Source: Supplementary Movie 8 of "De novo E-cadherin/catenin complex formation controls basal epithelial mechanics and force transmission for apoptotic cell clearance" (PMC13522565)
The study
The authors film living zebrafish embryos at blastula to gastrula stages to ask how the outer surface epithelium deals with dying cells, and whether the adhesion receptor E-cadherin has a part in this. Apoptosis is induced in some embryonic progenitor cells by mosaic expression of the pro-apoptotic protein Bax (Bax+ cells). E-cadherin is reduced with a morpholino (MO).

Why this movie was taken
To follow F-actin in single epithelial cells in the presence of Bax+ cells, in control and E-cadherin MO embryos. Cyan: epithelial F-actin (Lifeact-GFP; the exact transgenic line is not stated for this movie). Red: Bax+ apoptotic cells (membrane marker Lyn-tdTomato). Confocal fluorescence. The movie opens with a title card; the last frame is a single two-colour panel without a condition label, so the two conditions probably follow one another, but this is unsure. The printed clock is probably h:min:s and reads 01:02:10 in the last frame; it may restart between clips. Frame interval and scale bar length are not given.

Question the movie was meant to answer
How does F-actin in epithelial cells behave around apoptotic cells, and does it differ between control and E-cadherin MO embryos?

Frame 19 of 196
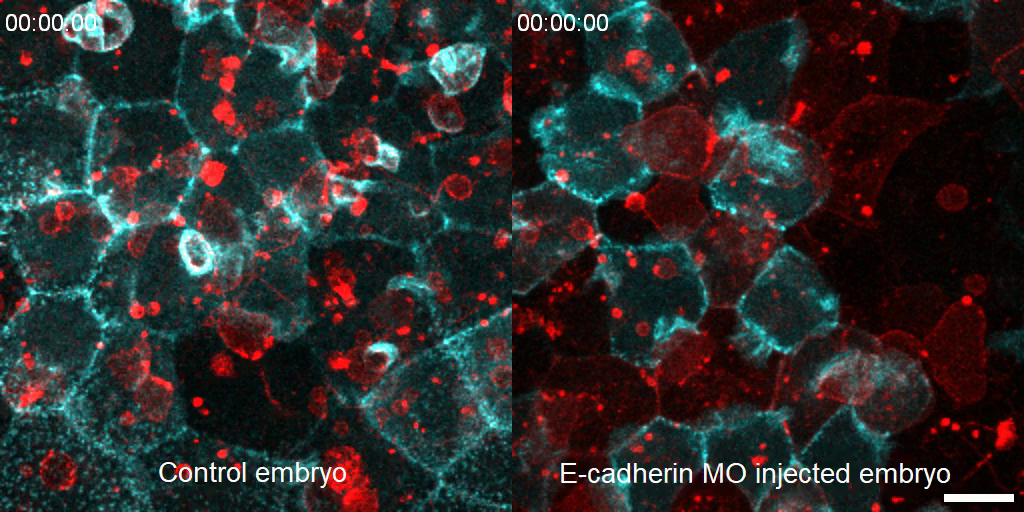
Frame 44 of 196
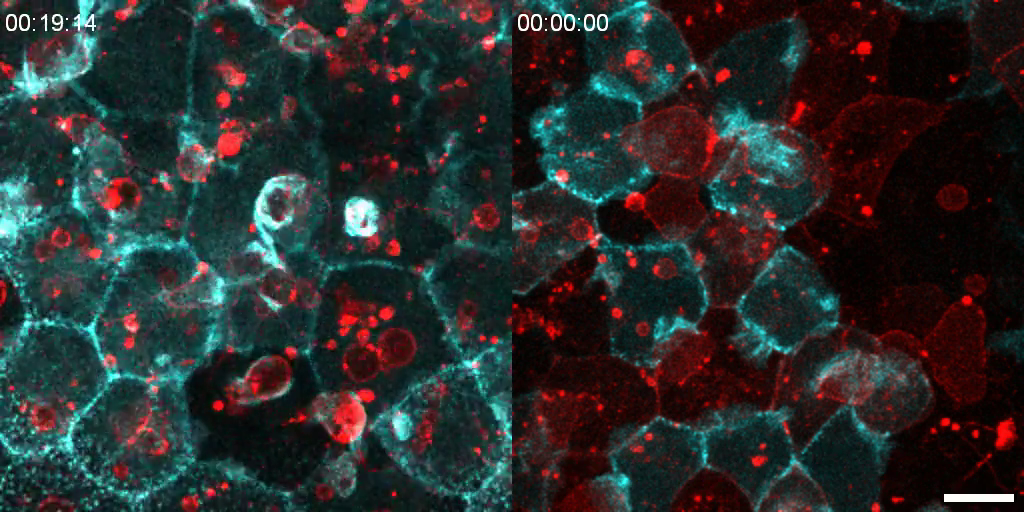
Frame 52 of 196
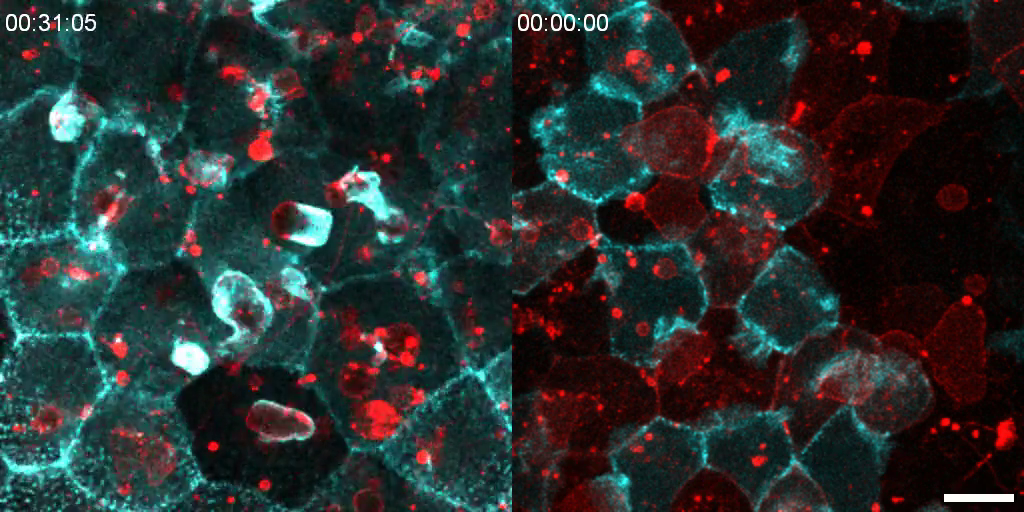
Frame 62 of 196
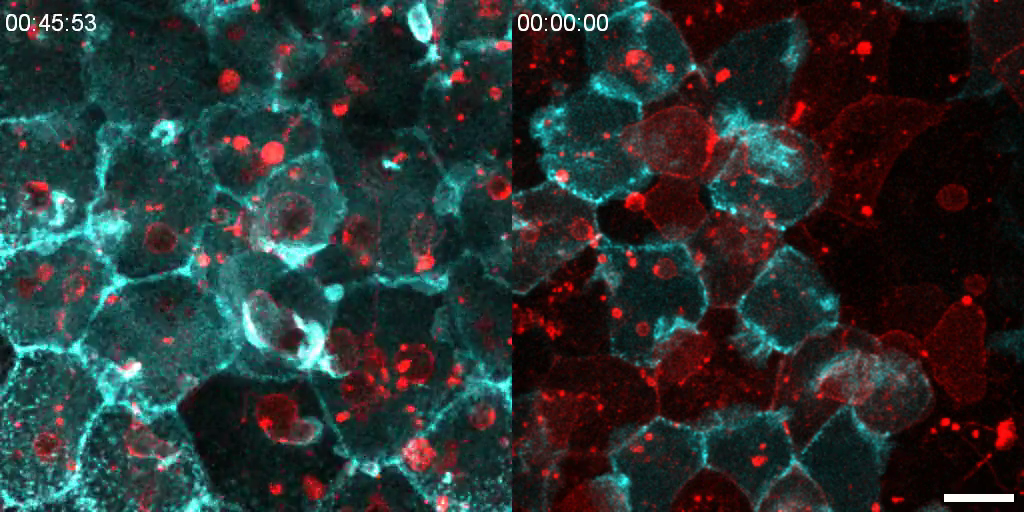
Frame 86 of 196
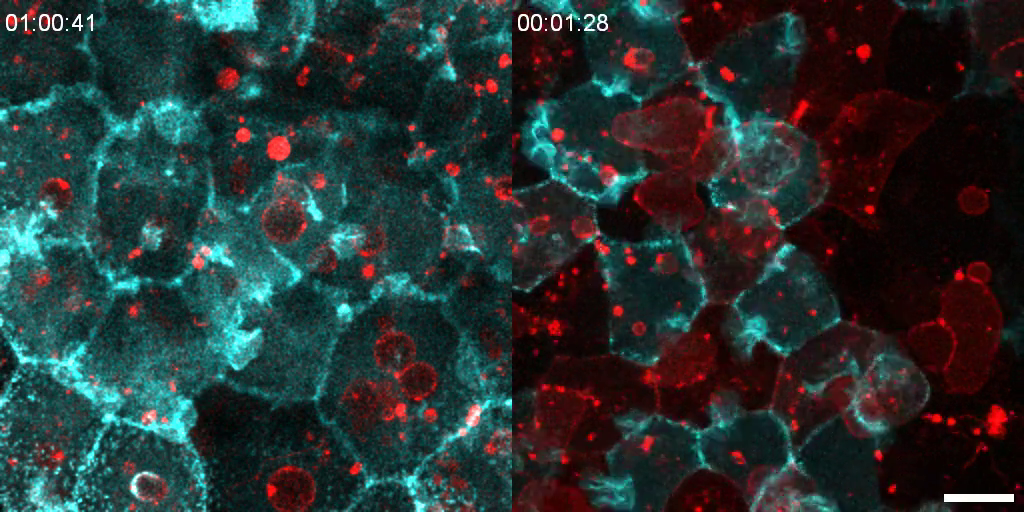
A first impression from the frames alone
Epithelial actin repeatedly closes around and leaves what is probably the same Bax+ body. Seen: a ring at about 21 min opens by 24 min, is closed again at 28-30 min, becomes a sleeve at 31 min, leaves the body nearly bare at 36-40 min, closes at 43 min and is gone at 44 min. Established: actin flashing occurs on some macrophage phagosomes. Inference: the epithelium may flash actin on sealed phagosomes holding apoptotic bodies, perhaps to squeeze, move or delay maturation of the cargo. If so, a ring in a still image cannot be counted as a cup. Repeated attempts on an unsealed target remain possible.

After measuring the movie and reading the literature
Actin returns around a probably engulfed dead cell
In one zebrafish embryo, two surface cells were seen to wrap the same dying-cell body in actin, lose the wrap and make it again minutes later, while their own free actin marker fell by about a quarter to a third, but whether the body was already sealed inside was not tested.

What is missing comes first: whether the body was sealed inside the epithelial cell could not be tested, since the movie has no depth and no membrane-seal marker.

Surface cells of the early zebrafish embryo swallow dying cells. The question was whether actin closes around one body once, or comes back. In one embryo I followed two bodies closely and it came back on both.

The named body is one object from 25 min on. Actin closes round it by 28-30 min, becomes a sleeve as the body slides out at 31 min, and is gone by 38-40 min. A thin outline appears at 41 min, a complete saturated coat at 42.9 min, and the next frame is bare. The earlier ring at 21 min cannot be given to the same body, because two red bodies touch there.

A second body, in the Lifeact-poor cell, has coats peaking at 31, 38.5 and 47.4 min with bare gaps, then stays bare for 13 min. By eye it is elongated, bent and pinched in these coats; the first body stays round in its own, so shape change goes with 3 of 4.

At 4 of 4 sharp coats the free Lifeact of the host cell falls and returns in the next frame, while the field as a whole does not change. This suggests the coat is made by that cell. It was noticed afterwards, and across all frames the correlation is weak for body 1 and absent for body 2.

Is the body inside? In bare frames 53-58 its centre is as dark as that of settled bodies that stay bare for up to 41 frames. But the cup-like frame 51 is equally dark, and the second body's hole is shallow even long after its last coat. In two other movies, new phagosomes do not visibly flash. I still favour a flash on a just-internalised body, at about 0.6; repeated attempts on an open target are the main rival.

The paper's Supplementary Fig. 2G shows this field at three times with rings marked, without following a body; the passages I read do not mention actin returning. Other supplementary figures and the review file were not read. Its scoring rule uses raised F-actin to call targets, so a re-coated phagosome could be miscounted; that is inference.

Repeated flashes on phagosomes are known in macrophages, and by citation in cultured epithelial cells. What is left as new is the cargo and the living epithelium. Function, period and frequency remain untested.

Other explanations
1. Repeated attempts on an unsealed target (about 0.32). For: coats at 35-47 on body 2 look like this; host depletion and a dark centre fit equally; no flashes on new phagosomes in two other movies. Against: complete cover, round and nearly still body between the last coats. 2. Epithelial arms, the paper's pushing protrusions (0.05). For: rear sleeve at 52. Against: complete coat at 60 with the body moving under 7 px; the 51-52 step is near 4 um/min if the 20 um bar is about 70 px, below the paper's 8.2 um/min threshold. 3. Different bodies in turn: likely contributes between 45 and 48; for 48-72 one red outline is present in every frame, as far as 2D can tell. 4. Cortex of the dying body: against, the Lifeact line is epithelium-only by the legend, the body interior is dark, host Lifeact falls. 5. Focus, gain or codec: against, neighbouring cells and the global median do not change in the flash frames; local focus shifts remain possible and could explain the varying hole depth.

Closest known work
PMC2920849 (opened, keyword passages): repeated actin flashes form cages around Cryptococcus phagosomes in macrophages; it describes Yam and Theriot 2004, repeated actin assembly on Listeria phagosomes in epithelial cells, and Liebl and Griffiths 2009, beads in macrophages (neither opened). Same: brief, repeated coats on a phagosome, also in epithelial cells. Left as new, if sealing holds: apoptotic-cell cargo about 12 um wide, in the surface epithelium of a living embryo, with a measurable fall of the host cell's Lifeact. PMC12111861 (opened): no passage on flashes. PMC2699028 (not opened; InlA beads in MDCK and Caco-2 cells) and PMC7744523 (not opened; actin must leave before lysosome fusion) were only seen in search results. A 2020 report that flashes deform macrophage phagosome contents is from memory, not opened.

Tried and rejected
Centre brightness as a test for open cup versus closed shell: fails, 49-50 (1.49, 1.31) overlap with 60 (1.63). Dark centre as proof of sealing: not specific (frame 51). A fixed period: rejected, gaps of 7.4, 8.9 and about 13 min. Shape from mask solidity: misses the C shape. Right-hand neighbour body (rings at 43-44 and 55): identity lost between. Automated census as a rate: detector caught 2 of 4 sharp coats and mixes small bodies and junctions. Flashing confined to young phagosomes: withdrawn, ages of settled bodies unknown and new phagosomes in two other movies did not flash. Morpholino panel: no valid counterpart.

